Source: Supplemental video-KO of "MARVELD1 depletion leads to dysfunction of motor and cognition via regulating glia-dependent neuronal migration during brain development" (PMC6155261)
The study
The authors use mice lacking MARVELD1, in the whole body or in selected brain cells, to test what this gene does in brain development, including how neurons move to their positions. The cerebellum serves as their model.

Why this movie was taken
It is the knockout member of a set of three time-lapse movies (wild type, knockout, knockout plus a FAK inhibitor). Small pieces of cerebellum from 5-day-old mice were placed on poly-lysine-coated coverslips and cultured for 30 h before imaging; the neuronal cells around the explants, described as migrating granule cells, were then filmed. This movie is the whole-body MARVELD1 knockout, apparently without inhibitor. Single panel; it looks like unlabelled transmitted light, so no colour reports a molecule. The paper gives 20 min between pictures, but it is unsure whether this applies to every movie frame, and many frames are repeats. No clock or scale bar is visible in the frames supplied; the "EgretSoft" text is a software watermark.

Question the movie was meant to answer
How do neuronal cells around a cerebellar explant lacking MARVELD1 move over time: how many, how far and in what directions?

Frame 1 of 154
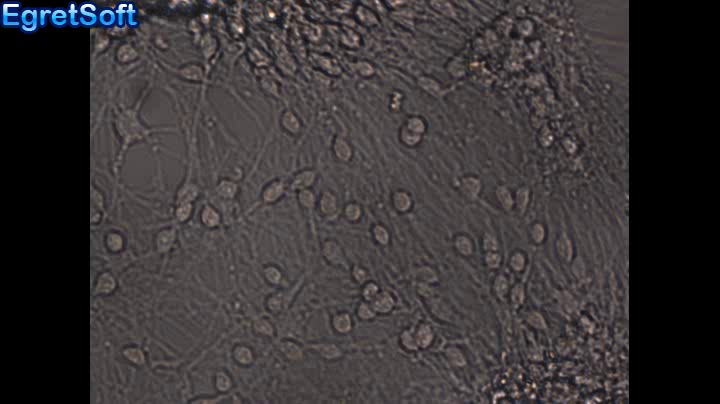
This is a cerebellar explant culture from a 5-day-old mouse, an age when granule neurons are still being born in the outer layer and starting to migrate inward. In such cultures, granule cells typically send out thin neurites first. The cell body then follows a leading process, as the cytoskeleton pulls the nucleus forward while adhesions form at the front and release behind. FAK helps turn over integrin adhesions, so the companion inhibitor movie suggests the authors suspect this step. Here every cell lacks MARVELD1, and the test is how far and in which directions the cell bodies travel.

After 30 h, outgrowth is already well advanced. Dense, refractile tissue along the upper edge and at the lower corner is probably explant, and between these masses lies a mat of fine processes, roughly aligned on the side nearer the dense tissue and more criss-crossed farther away. Dozens of small cell bodies, probably mostly granule neurons, sit on this mat. Some are oval or tapered into a process, a shape compatible with migration; others are round, paired or clustered, and may be resting, dividing or unhealthy. A larger branched cell among sparse fibres is probably glial. One frame shows polarity but not movement, so speed and direction remain open.

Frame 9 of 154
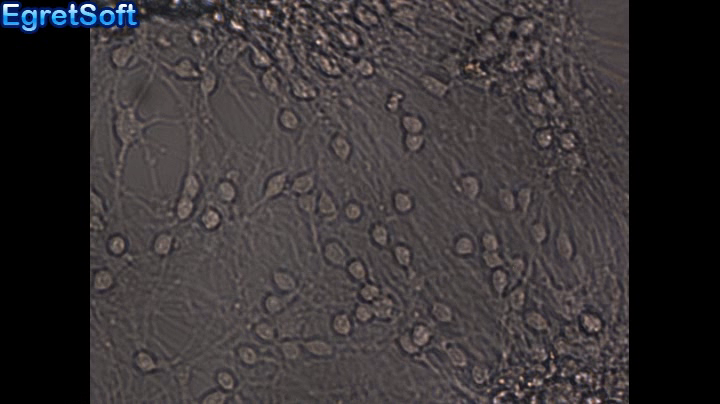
Only a few granule cells translocate their somata over this interval, while most stay within about one cell diameter of where they began. The clearest mover is a spindle-shaped cell on the fibre bundle beside the large branched cell. It slides nearly two cell lengths away from the upper explant, advancing at both real picture changes (most frames here are repeats). That fits nucleokinesis, with the fascicle probably serving as its track. Farther out, the lower-left cell lengthens, then shifts toward its process. In the middle of the mat a distinct cell body appears, probably a faint neighbour that crawled there or came into focus. The overlapping round pair separates into two abutting cells, from sliding or a recent division; no mitosis is visible.

Pauses are normal in granule cell migration, which is saltatory elsewhere. So the many still cells cannot yet be blamed on MARVELD1 loss; that needs longer tracks and the wild-type movie.

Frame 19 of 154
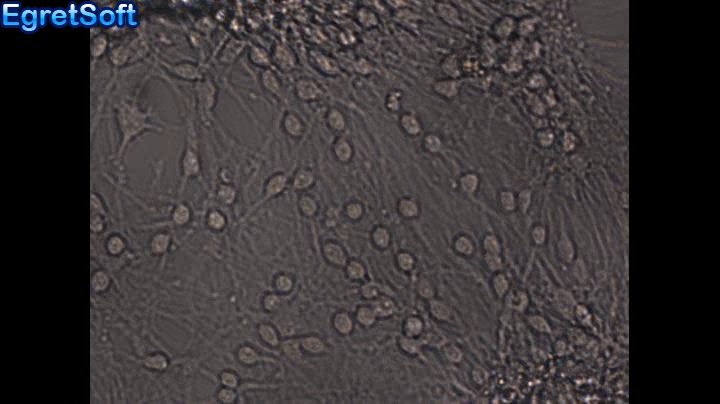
Granule cells keep moving in short, staggered bursts, and two cells on one track can head in opposite directions. On the fascicle beside the branched cell, two touching somata part: the upper one climbs about one cell length toward the upper explant, advancing at both picture changes, while its neighbour edges slightly the other way. The cell that slid off the explant earlier comes on more slowly along the same fibres, gaining over half a cell length and turning pale, so the two now approach each other. The fascicle therefore doesn't dictate heading; each cell probably sets its own polarity.

The abutting pair below the upper explant holds together at the first picture change, then one cell jumps clear away from the tissue, a saltatory step that doesn't settle whether they were sisters. A faint elongated soma also appears near that explant and then becomes a distinct oval, probably emerging from it.

The branched cell shortens its processes and broadens. One mid-mat soma vanishes, leaving small remnants, so death or loss of focus are both possible. Most other somata barely shift; MARVELD1 loss permits movement, but whether it slows it remains open.

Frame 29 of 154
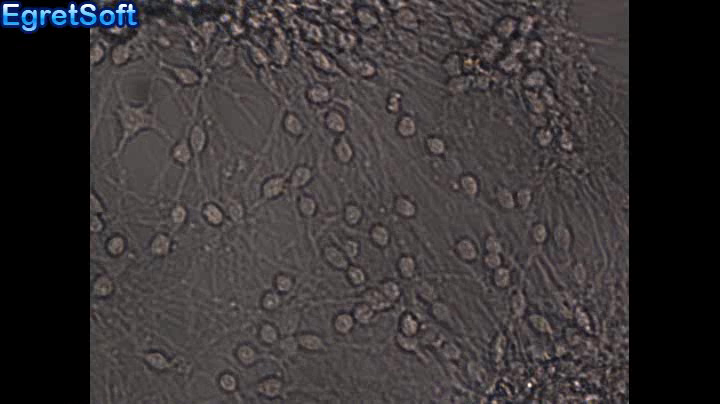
Granule cells on the fascicle beside the branched cell close on each other from opposite directions, each keeping its own heading. The climbing soma gains up to one more cell length toward the upper explant, mostly at the first picture change. The cell coming from the explant blurs, then reappears as a spindle about two cell lengths farther down the fibres, and the two end almost side by side, partners on one track. Polarity has thus stayed steady in both cells over several pictures without MARVELD1. The blur probably marks the cell flattening or leaving focus in transit.

At the lower margin, one of a touching pair jumps nearly two cell lengths toward the lower explant in a single picture change, roughly along a process already present, then slows. In mid-mat a faint soma emerges beside a stationary one, from beneath or from out of focus. Elsewhere, a crescent-shaped refractile body looks granular, probably shifting debris, while the neighbouring soma flattens and then appears to slip about a cell length away. Most other cells still barely move.

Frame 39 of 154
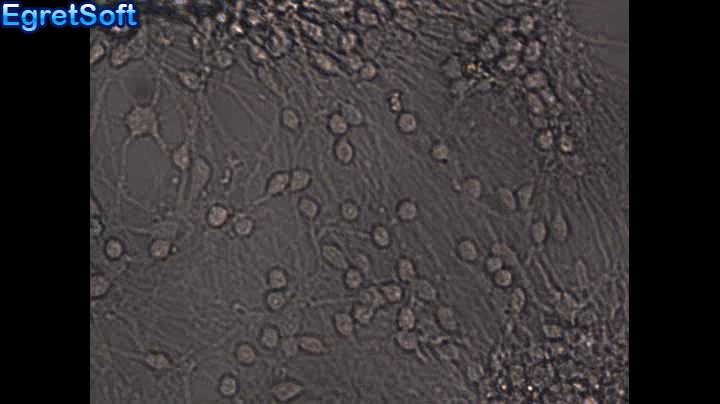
Most knockout granule cells still hold their positions, but two now make sustained runs away from the upper explant. The spindle on the fascicle beside the branched cell keeps its heading: it passes its partner, which has stopped climbing, and ends one to two cell lengths farther on, broader and fainter, either flattening or sinking out of focus. A round soma near the explant advances at both picture changes, nearly two cell lengths in all, slipping alongside a stationary neighbour. Polarity can therefore stay fixed long enough for repeated nucleokinesis without MARVELD1. Passing so close also suggests that contact with another soma doesn't necessarily stop a migrating cell.

At the lower margin, the soma that had jumped from its pair stretches into a spindle and shifts nearly one more cell length, probably as traction builds along its process. Below the branched cell, the soma that had slipped away turns from a faint body into a distinct round one, while another flattens against a neighbour and is lost, through spreading, death or defocus. The branched cell becomes a compact star with slender processes, consistent with continued remodelling.

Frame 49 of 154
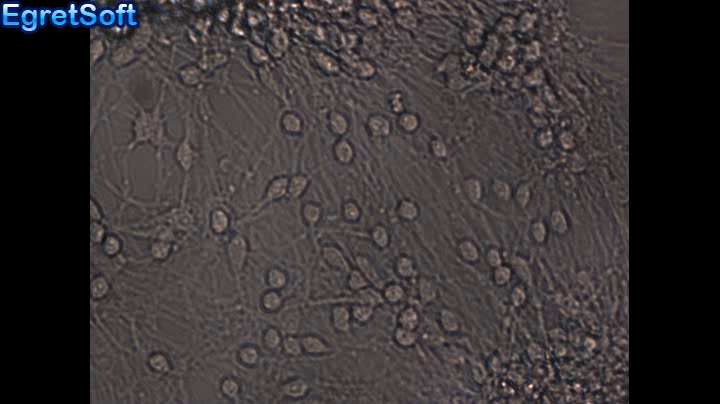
Knockout granule cells keep moving in bursts while most somata hold position, and motion and shape change remain loosely linked. Near the upper explant, the soma that had been advancing clears its stationary neighbour and slides just over one cell length, mostly at the first picture change, then settles as a distinct oval. This prolongs its run, and its path cuts obliquely across the outward direction, so nucleokinesis here isn't simply dispersal from the tissue.

The runner that passed its partner on the fascicle leaves its place. A pale, flat body appears farther along, then turns irregular and granular. If it's the same cell, it may have spread or begun to die. Nearby, the round soma that had slipped away from its neighbours fades while the pale body is already visible, and a spindle appears about one cell length beyond, probably the same cell repolarizing.

The fascicle partner becomes bipolar but barely advances: having a process at each end doesn't guarantee transport. The branched cell swaps longer arms for short spikes, while two lower-margin cells round up, perhaps pausing.

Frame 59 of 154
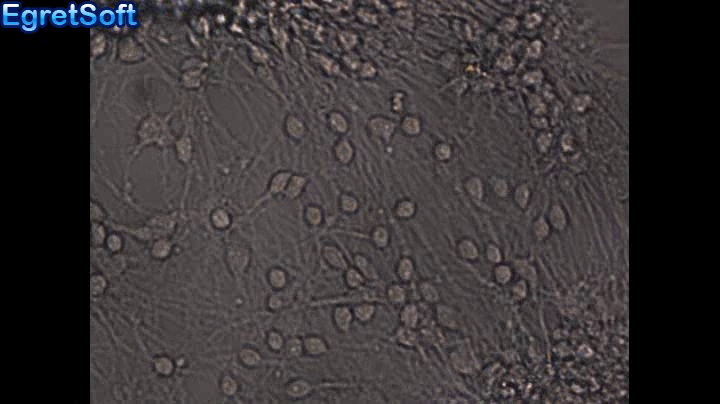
Knockout granule cells travel very little in this interval. Most somata hold position while shapes and processes change, so the cytoskeleton is active without moving the nucleus far. At the lower margin, a previously rounded cell now carries a long, thin process along the substrate, yet its soma barely moves. That fits repolarization before any nucleokinesis. Near the upper explant, the soma that had run alongside its neighbour stays put but tapers to a point facing away from the tissue, perhaps starting a new leading process, while a nearby spindle rounds up almost in place, probably pausing. On the explant's outer flank, a faint soma becomes distinct and shifts slightly, either emerging or coming into focus.

The pale granular body below the fascicle regains an outline, and a smooth, tapered soma takes shape beside it. One of them is probably the former runner, so spreading explains its pale phase better than the death I raised earlier. In mid-mat, one of a touching pair flattens irregularly, whether by spreading, degenerating or defocusing. The branched cell broadens again, its body nearing the fascicle partner, which shortens and widens without advancing.

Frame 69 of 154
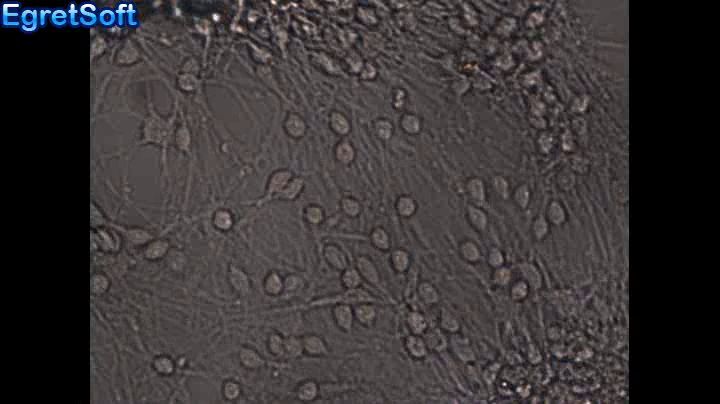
Knockout granule cells can make quick, isolated moves, but most still stay put. A round soma below the upper explant vanishes at the first picture change, and a tapered one appears several cell lengths outward at the second. They may be one cell making a long jump along the aligned fibres, though emergence from a cluster or from out of focus is equally possible.

The lower-margin cell advances about half a cell length toward its long process, then stops as a rounded soma. This supports repolarization before nucleokinesis, but the process yields only a short step. Beside the lower explant, one soma leaves its place and the cluster becomes several distinct round cells, probably by sliding past one another.

Below the branched cell, a pale, spread body gives way to a slender spindle about one cell length away, probably the same cell contracting and repolarizing. A triangular soma near the upper explant also becomes compact without travelling, so reshaping remains commoner than displacement.

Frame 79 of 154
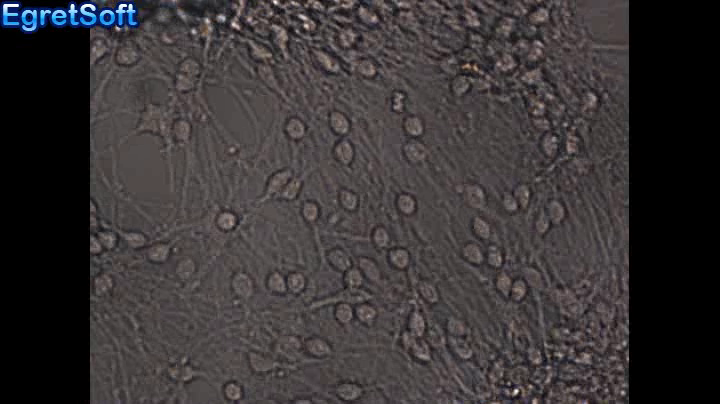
A few knockout granule cells make short, directed steps over this interval, while most somata stay put. The clearest is a rounded cell at the lower margin. Its soma advances at both picture changes, about two cell lengths in all, along the side where a thin process already lay, and ends as an oval. That fits repeated nucleokinesis behind a leading process, so such a process can yield more than the half-length step seen earlier.

Below the upper explant, a soma slips diagonally past its neighbour, mostly at the first change, flattening and then rounding on the outward side. Passing the neighbour again shows contact needn't block movement. In the group toward the lower explant, one soma shifts about a cell length and stops against another, while a nearby cell becomes a sharp spindle but moves only slightly.

Another lower-margin soma turns from round into a small, spiky body, either spreading or degenerating. The branched cell draws in again to a spiky star, continuing its remodelling.

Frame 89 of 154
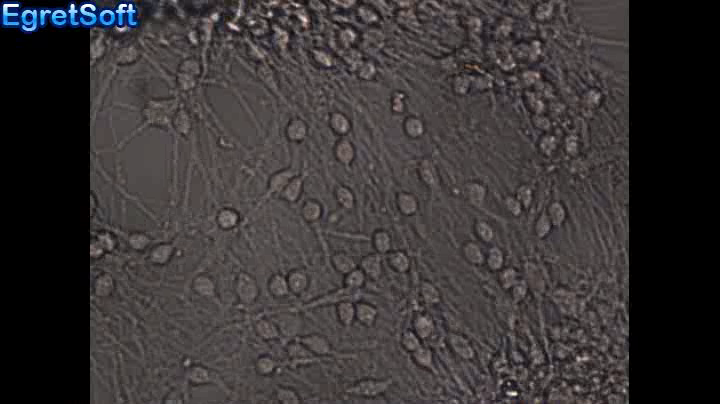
Knockout granule cells again pair reshaping with short steps, while most somata, including the group facing the lower explant, hold position. Below the upper explant, the soma that recently slipped past its neighbour first broadens into a pale triangle almost in place, then appears about one cell length farther out as a narrow body aligned with the fibres. This suggests spreading and repolarization preceded nucleokinesis. The lower-margin oval follows a similar order: it sharpens into a bipolar spindle, then shifts by up to one cell length toward the lower explant. A pale soma in the outer mat becomes irregular as it moves about one cell length, then rounds up.

The spiky lower-margin body regains a distinct oval soma with processes, so the degeneration I raised earlier now looks unlikely. A round cell beside it disappears at the first picture change, through exit, flattening or defocus. The branched cell re-extends long, thin arms, so its earlier retraction was reversible.

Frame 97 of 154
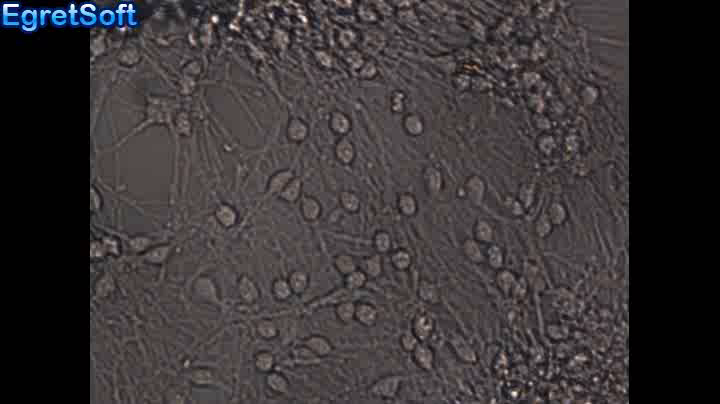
The lower-margin runner keeps its heading, so a knockout granule cell can string several steps together. The spindle advances about one more cell length toward the lower explant at this interval's single real picture change and ends as a broad triangle, perhaps spreading a new leading edge. Below the upper explant, the narrow soma also continues outward, by only about half a cell length, and fills out into an oval. This fits a spindle shape during transport and a rounder one during a pause, as described for granule cells in the developing cerebellum [PMC5483635].

At the lower margin, a faint soma near the field's edge is replaced by a distinct oval about one cell length nearer its neighbour, probably the same cell. Another oval becomes visible beside the lower explant, emerging from it or coming into focus. A soma in the nearby cluster gains coarse internal contrast without moving; stress, early death or overlap could explain it. The cell that had regained its oval form turns pale and flat again, and most other somata hold position.

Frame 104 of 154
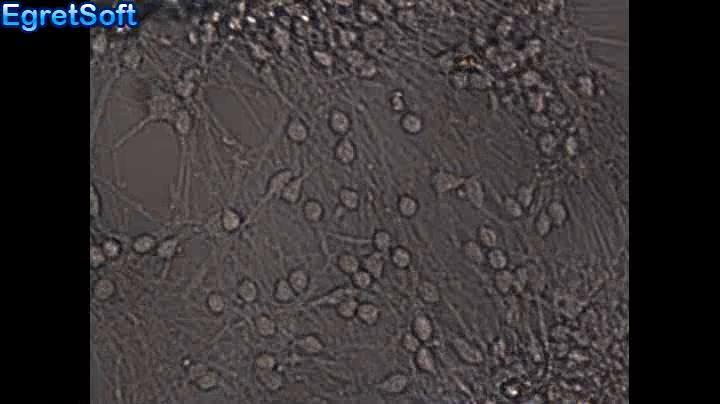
Knockout granule cells mostly change shape rather than travel here, and nearly all somata stay within about one cell length of their start. Below the upper explant, the narrow soma that had been moving outward turns sideways: it broadens at the first picture change, then becomes a triangle whose tip reaches the neighbouring soma. It probably extended a new process there, showing that one cell can redirect its polarity after an outward step.

In the cluster near the lower explant, the soma with coarse internal contrast first shows a single dark spot, then looks smooth and oval. The early death I raised is therefore less likely; transient vacuoles or overlapping material fit better. In the outer mat, a pale, flat body shrinks and then rounds into a distinct soma, consistent with reversible spreading.

The lower-margin runner loses its triangular outline for a compact oval and advances less than half a cell length, so its run has probably paused. The branched cell changes little.

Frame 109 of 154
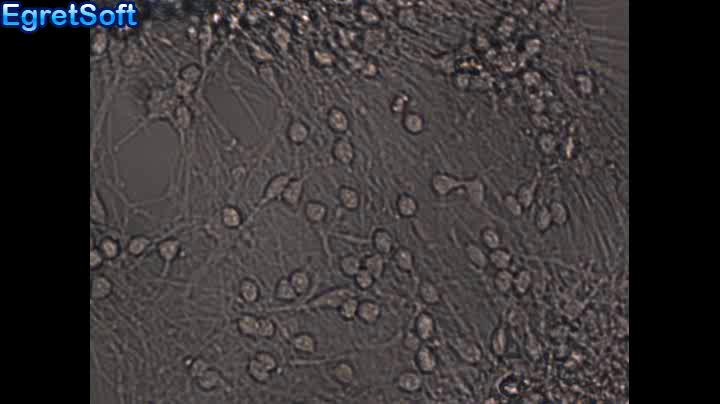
Granule cells in the knockout mostly round up or reshape close to where they were, with one probable larger move. In the outer mat, a round soma leaves its place and another appears about two cell lengths away, abutting a resident soma. This is probably the same cell, making one saltatory step and stopping on contact, although a second cell could have come into view.

Below the upper explant, the triangular soma condenses into an oval at the end away from its neighbour, leaving a narrow bridge between them. This supports the sideways process inferred earlier, but the nucleus hasn't followed it. The dumbbell shape resembles cytokinesis, yet the two were already separate somata, so division is unlikely.

At the lower margin, the runner ends its pause: its soma rounds up and shifts most of a cell length farther toward the lower explant, so it has kept one heading through several stops. A pale soma appears behind it. Somata beside that explant become more distinct without moving far; sharper focus may contribute, so they needn't be new arrivals.

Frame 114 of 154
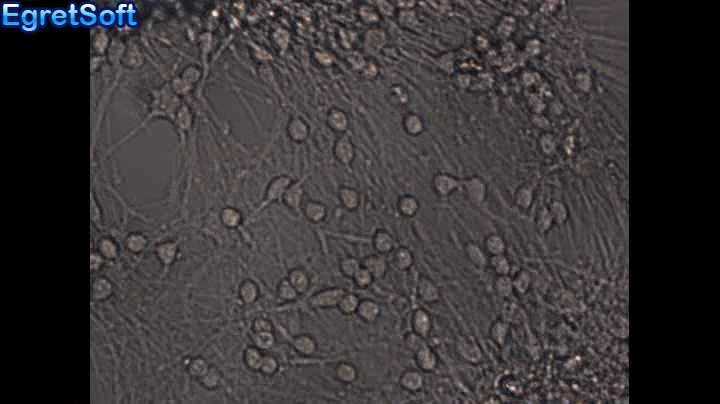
Knockout granule cells mainly rearrange around their neighbours over this interval, gaining little distance. In the outer mat, a side-by-side pair re-stacks along the direction of the nearby cluster, with one soma apparently sliding about one cell diameter around the other. Just below it, two overlapping somata separate into an abutting pair. Both changes fit cells crawling past each other while their contacts hold. No mitosis is visible, so the second pair needn't be newborn daughters.

Near the lower explant, the outer two somata of a short row shift less than half a cell length toward their neighbours, closing the gaps, perhaps drawn in by shared fibres or adhesion.

The narrow bridge below the upper explant persists with its two somata equally far apart, so this sideways process still hasn't pulled the nucleus along it. To one side, a pale soma beside a tapered one is lost, through overlap, spreading or defocus. A pale lower-margin soma sharpens into a round body in place, consistent with rounding or refocusing.

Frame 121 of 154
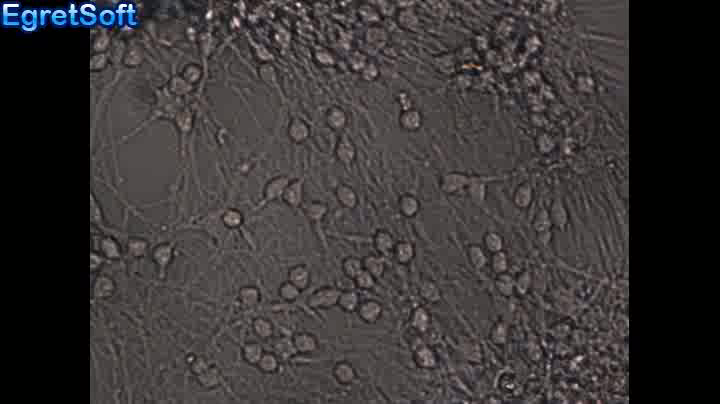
The bridged granule cell below the upper explant now moves along its sideways process. Its soma advances about half a cell length, flattens and meets its neighbour, closing the narrow gap. The nucleus has probably followed after a long delay, so the earlier stall was a pause. The pair coming together also argues further against cytokinesis. A thin process now projects from the neighbour's far side, though which cell made it is unclear.

At the lower margin, an overlapping pair leaves one soma in place while an irregular, spread body appears about one cell length away, beside the oval neighbour; probably one cell slid out and flattened. A long process nearby shortens, consistent with retraction. The long-distance runner, which had closed on the cells beside the lower explant, disappears, through exit, spreading or defocus. In mid-mat, a rounded soma becomes a wedge, tapering into a process without travelling. Most other knockout somata hold position, so cells are repolarizing more often than they are transporting their nuclei.

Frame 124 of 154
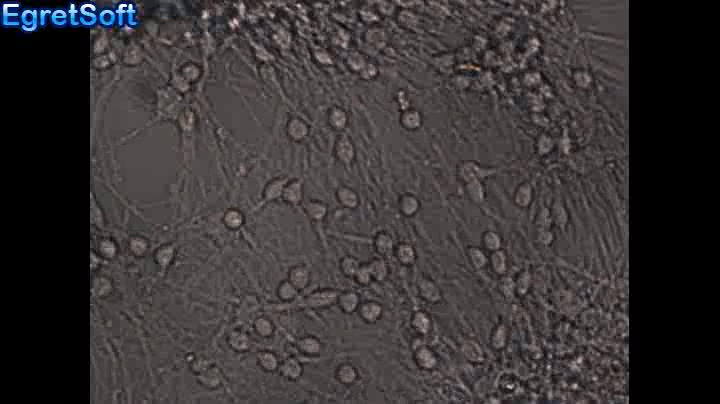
The sideways-moving granule cell below the upper explant keeps going. Its soma advances another half to one cell length, then sits stacked against its neighbour on the explant side. The thin process that seemed to leave the neighbour's far side now meets this advancing soma, so it was probably the mover's own leading process running past the neighbour. The neighbour narrows into an oval aligned outward, so contact hasn't locked the two together.

At the lower margin, the small group opens up. One soma shifts nearly a cell length away from the lower explant, while the irregular body gives way to a round soma about one cell length toward the field's edge. If it is the same cell, its spreading was reversible rather than degeneration. Nearby, a round soma is replaced by a pale patch, through flattening or defocus. In the adjacent chain, the spindle tapers into a longer, more continuous process but barely advances. Most other knockout somata hold position.

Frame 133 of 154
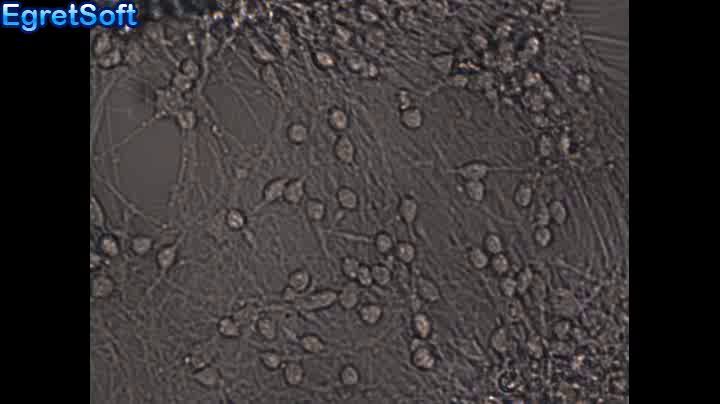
Knockout granule cells again put out processes more readily than they advance their somata. The clearest case is in mid-mat, where a round soma stretches into an oval and sends a thin process toward a neighbouring pair, while its body barely moves. That fits renewed polarity before any nucleokinesis. Below the upper explant, the sideways mover becomes a spindle with a long process still running past its neighbour, but its soma hardly advances. A second process now points the opposite way, so its run has paused with both directions open. The neighbour, meanwhile, rounds up.

At the lower margin, a round soma gives way to one about a cell length away, nearest the long process of the spindle chain, probably a single short step. Nearby, one of a touching pair shrinks to a small body, perhaps slipping beneath its partner or dying. A compact trio resolves into three round cells, suggesting looser contacts. Close to the lower explant, pale bodies become distinct ovals almost in place, through rounding or refocusing.

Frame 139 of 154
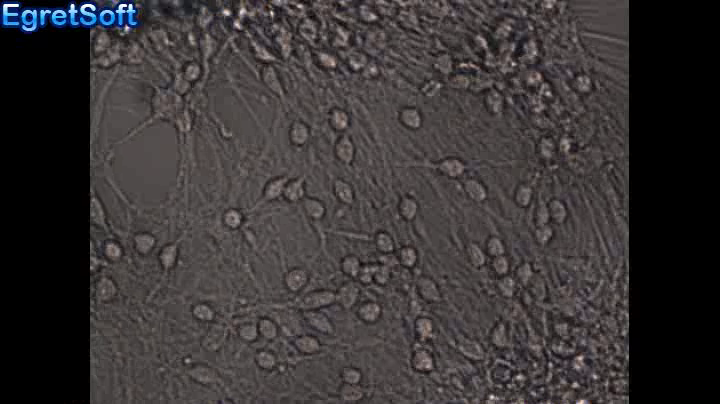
The sideways mover below the upper explant reverses, so this knockout granule cell did not keep its heading. At each of the two picture changes its soma slides about half a cell length back along the process at the opposite end, which extends ahead of it, until it parts from its neighbour. The old long process becomes fainter. That opposite process was out before the soma turned, so repolarization probably preceded nucleokinesis, with the former leading process becoming the trailing one.

In mid-mat, the oval that had just sent out a thin process rounds a little and stays put, so that extension hasn't yet led to transport.

At the lower margin, a round soma pales and shifts, then rounds up more than one cell length from the spindle chain, probably one flatten-and-move step. Another round soma nearby disappears, through exit, flattening or defocus. Toward the upper explant, a refractile granular fragment drifts from a resident soma and is probably dead-cell debris. Most other somata hold position.

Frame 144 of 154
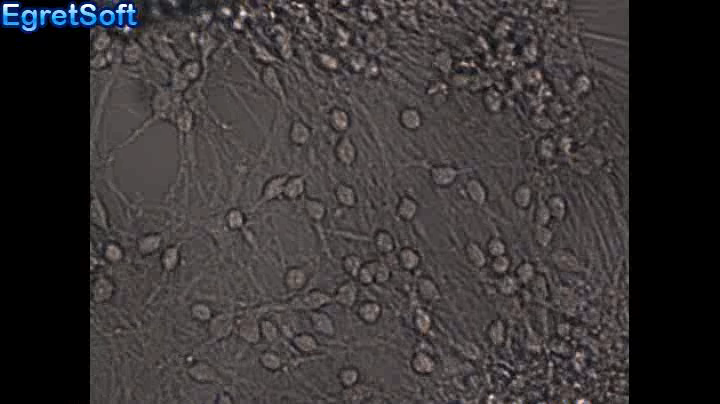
Knockout granule cells mostly reshape in place, and only one real picture change occurs here. The sideways mover below the upper explant keeps its reversed heading, but its soma shifts less than half a cell length. Its long front process becomes fainter, while a short stub remains on the trailing side. That fits a run slowing as its leading process weakens and its rear is drawn in. Its neighbour narrows and tapers outward, perhaps polarizing.

In the small mid-mat cluster, compressed bodies resolve into distinct round somata, probably by loosening contacts. At the outer edge, one round soma elongates while the cell beside it rounds up and its process fades, so neighbours aren't synchronized. Beside the lower explant, one soma sharpens into a spindle, another rounds up, and a pale, spread body appears, either emerging or coming into focus. At the lower margin, one of a vertical pair is nearly lost, through flattening or defocus.

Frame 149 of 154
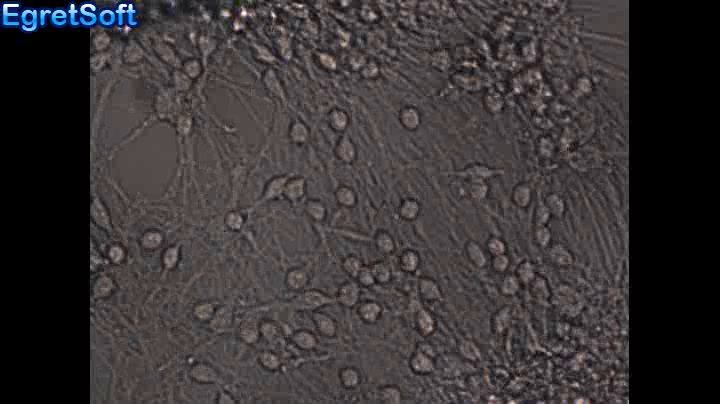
The sideways mover below the upper explant reverses again, so a knockout granule cell can shuttle along one track and cancel its own gain. At the single real picture change, its soma slides about one and a half cell lengths back toward its neighbour, settling on the neighbour's explant side as a flat spindle with a thin process at each end. The short stub I read as a rear being drawn in was therefore probably the next leading process. Keeping a process at both ends may let traction switch sides quickly, without building a new front. The neighbour loses its outward taper and rounds up, so the polarity I suspected did not last.

Beside the lower explant, one oval becomes an irregular body with thin processes but barely travels, while a pale, spread cell contracts, probably rounding up. A faint lower-margin soma gives way to a clearer one about a cell length away, possibly the same cell. Most other somata hold position.

